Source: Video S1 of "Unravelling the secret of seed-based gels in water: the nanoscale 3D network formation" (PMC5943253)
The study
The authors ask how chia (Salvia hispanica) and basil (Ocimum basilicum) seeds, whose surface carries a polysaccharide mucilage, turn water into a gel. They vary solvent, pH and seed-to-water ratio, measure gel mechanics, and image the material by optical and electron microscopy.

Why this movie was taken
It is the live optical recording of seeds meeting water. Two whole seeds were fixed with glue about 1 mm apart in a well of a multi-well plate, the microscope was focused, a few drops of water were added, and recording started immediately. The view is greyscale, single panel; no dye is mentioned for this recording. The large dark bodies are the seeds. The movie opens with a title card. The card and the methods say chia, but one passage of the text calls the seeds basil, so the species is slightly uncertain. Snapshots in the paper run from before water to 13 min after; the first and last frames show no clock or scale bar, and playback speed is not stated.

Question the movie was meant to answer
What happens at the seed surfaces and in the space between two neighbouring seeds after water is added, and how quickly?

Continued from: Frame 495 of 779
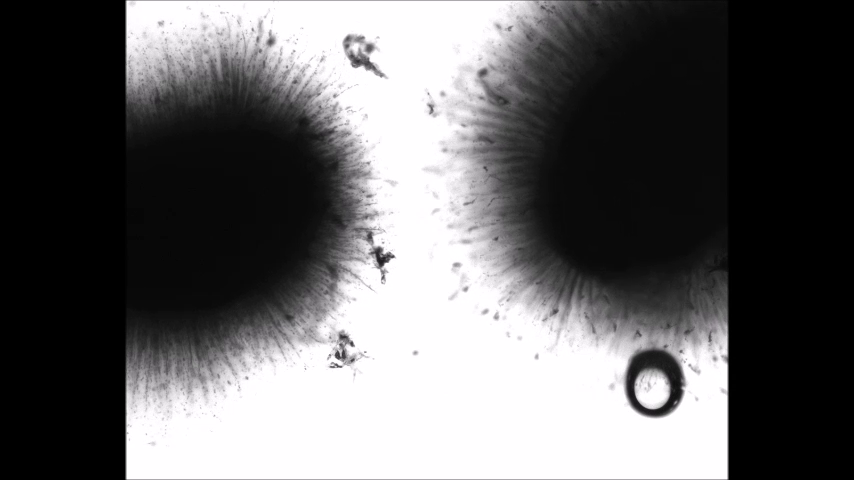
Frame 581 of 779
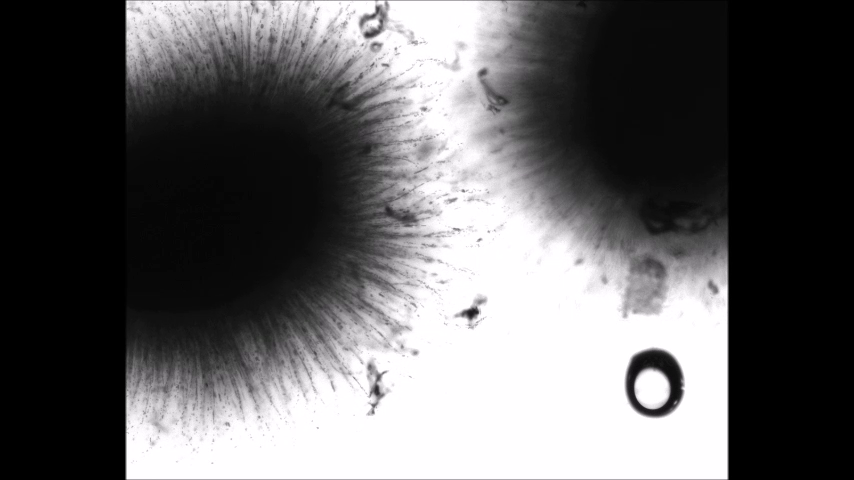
The loosened second nutlet now reverses its slide: it moves upward and then away from its neighbour, while the first nutlet's coat keeps advancing but increasingly slowly. The stationary bubble rules out a stage movement. Swelling mucilage is probably exerting the force. Expanding gel beneath the second nutlet may have broken what remained of its glue bond; a crumpled mass and translucent patch left behind as it moves could be glue or loosened wall. Its coat also blurs further, so it may have risen out of focus. Most of this shift precedes visible contact between the fringes, favouring leverage from below or contact through clear gel, though a current could contribute.

The first nutlet's rooted columns lengthen into beaded threads, perhaps fibril bundles carrying wall fragments, and push two debris clumps outward. Their slowing fits a swelling gel that is diluting while its tethered network resists stretching. The comma-shaped debris stays put even as the second nutlet slides, strengthening the case that it is stuck to the well. In the upper gap the fringes now appear to touch or overlap, but overlap in projection does not prove entanglement. The lower gap still looks open, partly because the second nutlet carried its coat away.

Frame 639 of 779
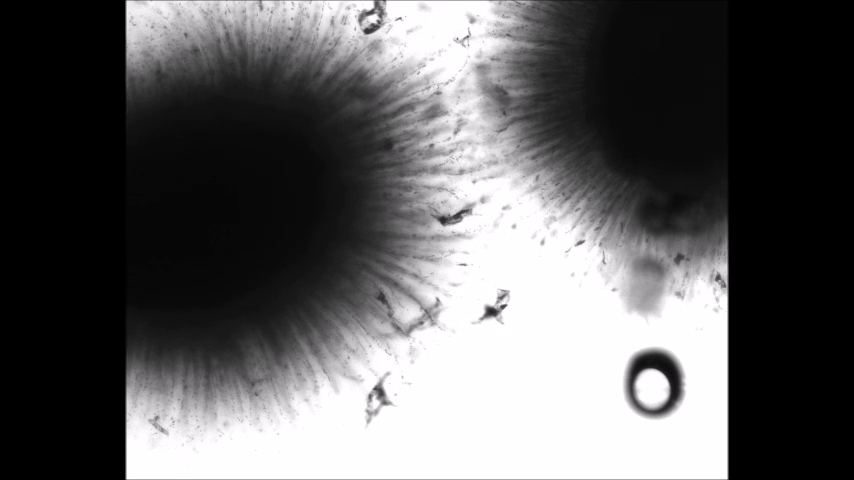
Both mucilage coats keep swelling, but the second nutlet's suddenly crisp columns were revealed by refocusing and are not new growth. They sharpen just as the bubble, comma-shaped debris, translucent patch and crumpled mass blur. This supports my guess that the second nutlet now sits at a different height, while the patch and mass were probably left nearer the well floor. Its sideways shift has slowed to a creep.

The coat's underlying form survived that displacement: long columns remain radial and rooted, as expected if fibrils or cross-linked polymer tether the gel to the fruit wall. Fragments scattered beyond their tips may be riding in clear gel.

At the first nutlet, the visible fringe spreads several times more slowly than when the second nutlet began to move away, a slowing already clear before the refocus. One embedded fragment still travels outward steadily, whereas the clump ahead of it has almost stopped, so local swelling or drag differs within a coat that is slowing overall.

In the upper gap the fringes nearly meet or overlap, but their differing sharpness weakens my earlier suggestion of contact; the lower gap has no visible columns crossing it.

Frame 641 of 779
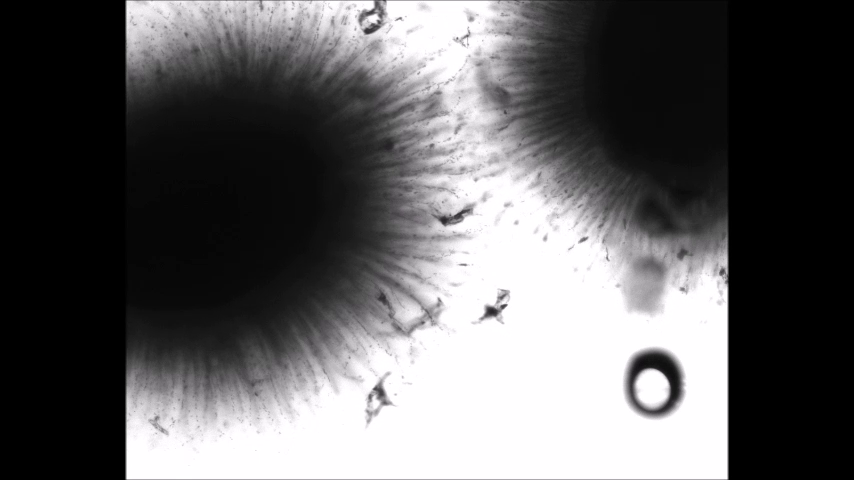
The second nutlet makes a small, abrupt adjustment, carrying its mucilage coat with it. Fragments around its lower end shift away from the neighbour and upward in one step, while pieces near its upper facing side barely move. That unequal motion fits a slight turn or tilt, of about a degree in the image, better than a straight slide. The first nutlet, the bubble and the comma-shaped debris stay put, so the cause is neither stage movement nor a skip in playback, which should have advanced both coats.

The coat keeps its radial order and the outlying fragments move largely with it, supporting a cohesive gel that extends beyond the visible columns. A dark, lobed mass under the nutlet also changes shape, perhaps glue or loosened wall seen from a new angle. Uneven swelling underneath may have broken a remaining attachment. Neither coat visibly lengthens, and no new contact forms.

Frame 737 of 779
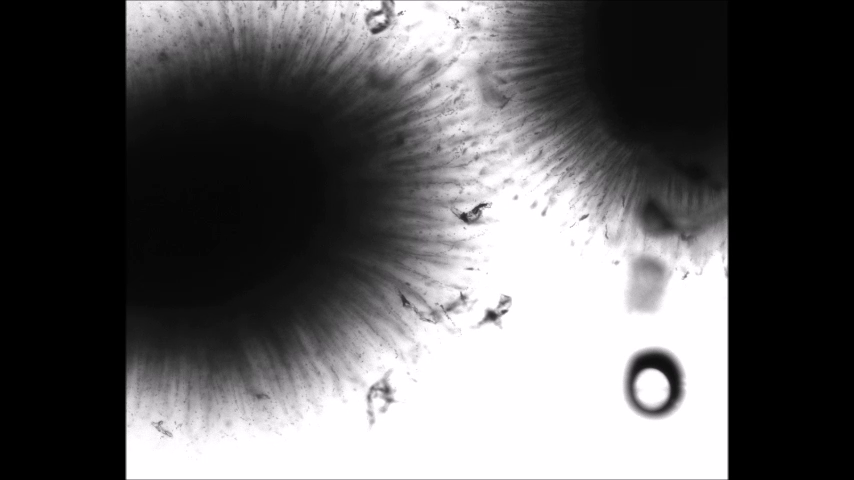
The first nutlet's mucilage is still swelling but continues to slow. Its facing fragment is carried outward quickly at first, then creeps, and folds as it goes. Slowing is what a gel should do as its polysaccharide dilutes and its tethered network resists stretching, although clear gel from the other coat could also be holding the fragment back.

The second nutlet's sudden adjustment does not end at once. Its lower end and the fragments around it creep upward, more slowly toward the end, while its upper facing side barely shifts, fitting a continuing turn or tilt that fades as the coats settle. Wall-rooted columns become visible near the lobed mass, probably through this reorientation. The comma-shaped debris, now overlain by the second nutlet's fringe, stays in place: a brief refocus late in the interval shows it sharply where it has lain since well before this interval. It is probably stuck to the well while the coats move over it.

In the upper gap, the clear strip narrows as the fringes crowd together and appear to overlap, strengthening the case for contact. No distinct boundary remains there, but a projected image cannot show whether the chains have entangled. The lower gap remains visibly open.

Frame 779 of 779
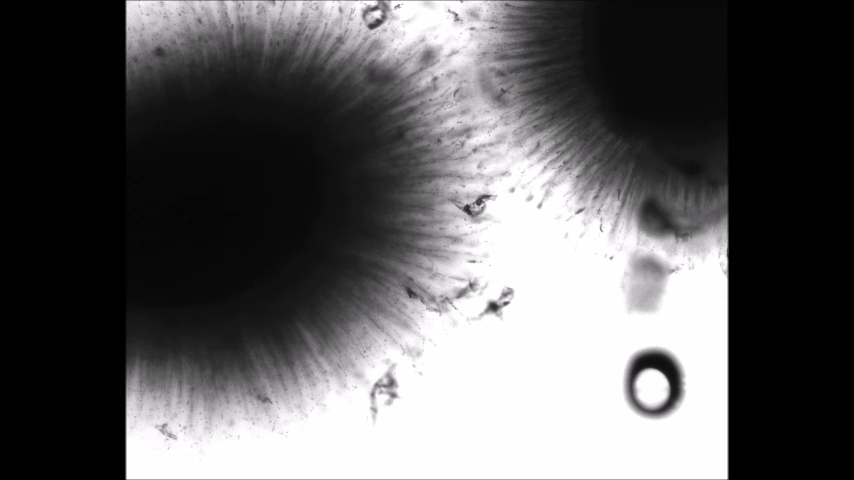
Both mucilage coats are now near a plateau: their columns stay rooted and keep their radial order, but their tips advance only slightly. This continues the slowing expected as polysaccharide dilutes and the tethered network resists stretching.

The first nutlet's coat instead shows a slow, coordinated drift. Fragments on its facing and lower facing sides creep upward, one near the top shifts back from the gap, and those along the bottom edge toward it, while the bubble and translucent patch stay still. That pattern fits a slight turn, of roughly one degree, with a little outward swelling. The second nutlet still creeps upward too, so the facing sides move the same way, as they would if gel joins them and one coat pulls the other; uneven push from gel beneath each nutlet could do the same. The debris clump just beyond the first nutlet's lower columns drifts with its coat, so clear gel probably reaches it. It is not the comma-shaped piece, which lies in the upper gap.

In the upper gap the fringes stay intermingled in projection without a clear boundary, while the lower gap remains visibly open. The movie therefore supports apparent contact, but neither proves entanglement nor times it.

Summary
Chia nutlets carry a water-swelling polysaccharide mucilage, which in related nutlets is stored in dead outer fruit-wall cells. Hydration probably swells this store until the cells rupture, extending fibril-rich columns still tethered to the wall. Playback speed is unstated and probably changes within the movie, so frame numbers give order, not rates.

Both nutlets were dry through frame 55. Water arrived around frames 85–99, and by frames 113–119 the second nutlet's facing rim had roughened slightly. By frame 221 both nutlets bore visible fringes. These became radial columns by frame 417, when together they spanned about a quarter of the gap, and about seven-tenths by frame 495. Growth per frame jumped near frames 334 and 445, each time on both nutlets together, which points to faster playback. Within each stretch before frame 445 the first nutlet's growth was steady or gently declining; after about frame 500 it slowed continuously to a near-plateau. The second nutlet lost its trapped air around frames 439–455, then lurched, drifted, slid toward its neighbour by frame 495 and moved away again by frame 581, later turning or tilting. By frame 779 the fringes overlapped in projection in the upper gap, while the lower gap looked open.

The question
After wetting, both fruit walls release mucilage that grows outward as dense, rooted, radial columns and carries wall fragments with it. The movie shows this clearly (frames 55, 113, 221, 417 and 495). Between the nutlets, the fringes approach and finally intermingle in projection in the upper gap (frames 581, 737 and 779). True contact or entanglement is not proved, because the coats may lie at different heights and clear gel could meet earlier unseen. Movement of the second nutlet both closed and reopened the gap. Speed is answered only in order: an early start, sustained growth, then a long slowing. The apparent acceleration is probably playback; if so, most of the elapsed time lies after frame 445. The paper's snapshots suggest a scale of minutes, but these frames cannot be assigned minutes. Overall: partly.

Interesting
1. The columns stay radial and rooted even when a nutlet moves (frames 455–779). Cellulose may anchor the mucilage, perhaps cell by cell; in related nutlets, cellulose fibrils attach mucilage to the surface, and in basil they coil inside separate tubules with starch grains (PMC6057646). The order is clear; the composition is a guess. Test with cellulose and pectin dyes, polarised light and cellulase digestion; iodine staining for starch could also help settle whether these are basil.

2. The second nutlet moves while the bubble and first nutlet hold still, starting just after its trapped air escapes (frames 455–641), and leaves a translucent patch near where its dry flap lay, probably glue. Swelling may generate enough force to break the bond, which could help nutlets shift in soil. I am moderately confident of swelling force, but loss of the air pocket, weakened glue or currents could contribute. Test with a force sensor, compare water with a non-swelling liquid, and repeat with the air removed first.

3. Fragments travel ahead of the visible columns (frames 417–639), as if carried in a clear outer gel. In Plantago ovata, a very hydrophilic, pectin-rich layer emerges first and forms the expansion front (PMC7366641); something similar could happen here. I am fairly confident of the gel, less so of its composition. Test with particle exclusion, such as India ink, and with pectin stain. Time-stamped imaging would show whether release ever truly accelerates.

